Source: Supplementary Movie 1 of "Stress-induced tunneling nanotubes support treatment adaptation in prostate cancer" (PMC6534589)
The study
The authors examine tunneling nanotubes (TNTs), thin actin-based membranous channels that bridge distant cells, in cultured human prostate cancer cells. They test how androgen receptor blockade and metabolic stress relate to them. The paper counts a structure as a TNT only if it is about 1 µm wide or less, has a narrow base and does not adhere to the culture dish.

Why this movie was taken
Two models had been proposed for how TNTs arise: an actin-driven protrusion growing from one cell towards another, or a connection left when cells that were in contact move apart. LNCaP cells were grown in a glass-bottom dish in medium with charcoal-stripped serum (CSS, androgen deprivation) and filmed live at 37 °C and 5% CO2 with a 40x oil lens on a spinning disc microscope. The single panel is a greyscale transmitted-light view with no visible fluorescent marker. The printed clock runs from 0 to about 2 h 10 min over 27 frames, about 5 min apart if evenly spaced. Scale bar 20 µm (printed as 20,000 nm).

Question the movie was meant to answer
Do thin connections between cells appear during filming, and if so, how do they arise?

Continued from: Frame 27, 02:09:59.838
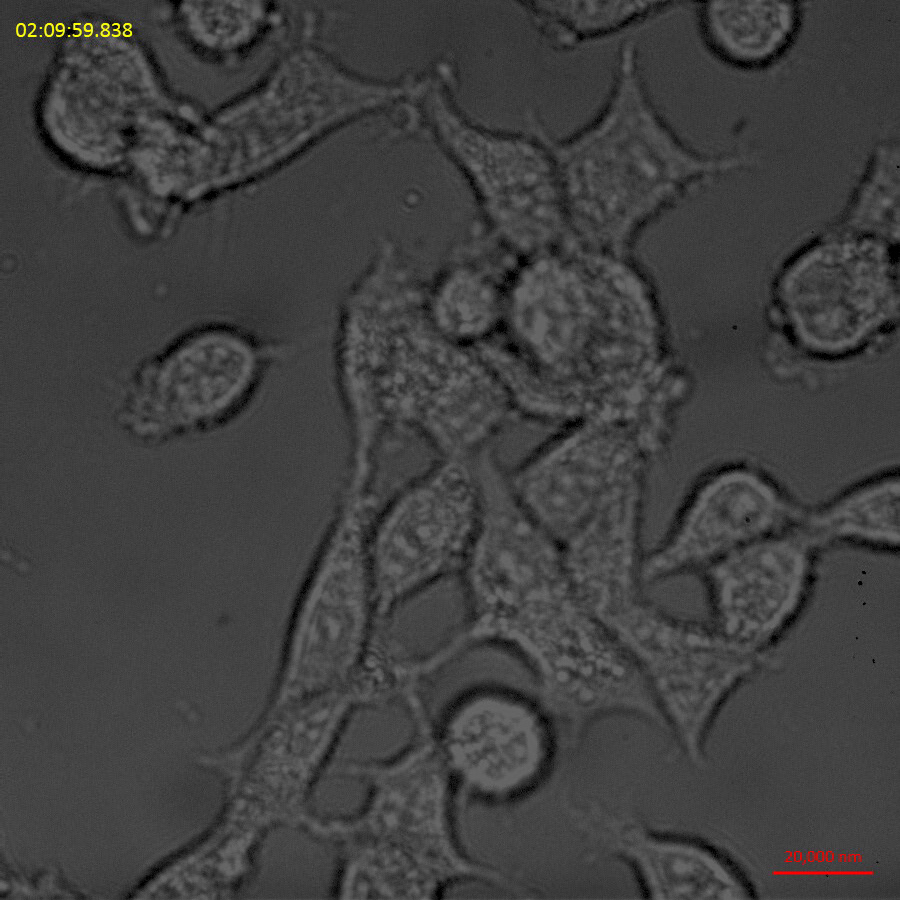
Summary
LNCaP cells appear to hold their network together by balancing protrusion, cell-cell adhesion and contraction. Probably, actin pushes edges outward, adhesions keep contacts attached, and actomyosin tension stretches or breaks them. At the start, many cells already touch, and a fibre about 1 µm wide reaches the far-right round cell; it lets go and recoils by 15 min. Over the same time one cell retracts a tip by 20–22 µm, while two contacts are drawn into necks about 17 and 12 µm long; the second is reabsorbed by 25 min. At 40–45 min, a strand appears between cells that looked separate, and by 60 min it has become broad contact; an older bridge to the large spindle cell is lost by 50 min. From 50 to 80 min, the cluster's left cell moves away, and a thin strand joins it to the upper triangular cell from about 75–85 min. Also by 75 min, a strand about 2 µm wide is left below a knobbed junction and lasts to the end. At 95 min the upper-right cells are joined by a thin thread that breaks by 100 min. By 125 min, the left cell has lost its last neck, and it then rounds. The network is continually remodelled, and most links are temporary or change shape.

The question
The movie answers this partly. Narrow connections do appear, mostly as touching cells separate. The strand below the junction (by 75 min) is left behind as cell margins retract, with no growing tip. The strand between the triangular and departing cells runs about 15 µm at 85–95 min, swings with the triangular cell's corner while staying straight, and no longer reaches the departing cell at the end; it is the best candidate for a suspended tube, though a retraction fibre isn't excluded. The thread at 95 min is also drawn out as cells part. The early necks are too wide or broad-based. Protrusion is also possible: at 40–45 min a strand closes a visible gap but thickens into contact, with earlier contact under the out-of-focus object not excluded, and by 80 min a narrow process again spans a lost bridge. Separation is favoured here; other work finds both routes, depending on the cells (PMC13237313). No structure is confirmed as a TNT, and one condition without a control cannot show an effect of androgen deprivation.

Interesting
First, several links meet at a small knobbed junction that persists from the first frame as cells around it move, and the longest-lived strand hangs from it. It could be an adhesive anchor, a midbody remnant or cell debris. I am fairly sure it persists, but unsure what it is. Live imaging of E-cadherin, actin and a midbody marker such as MKLP1 would separate these options.

Second, the large cell beside that junction is packed with granules, visible early and striking by 60 min. They could be lipid droplets, lysosomes or vacuoles, perhaps related to stress. The granularity is clear, but its identity and cause are guesses. BODIPY and LysoTracker, with androgen restored in parallel, would test this.

Third, the round cell below stays spherical from at least 5 to 130 min while shifting roughly 24 µm overall, with no visible division. It could be delayed in mitosis, weakly attached or dying, and neighbours may be moving it. I am confident of the rounding, not the cause. H2B-GFP, a caspase reporter and adhesion imaging would distinguish these.

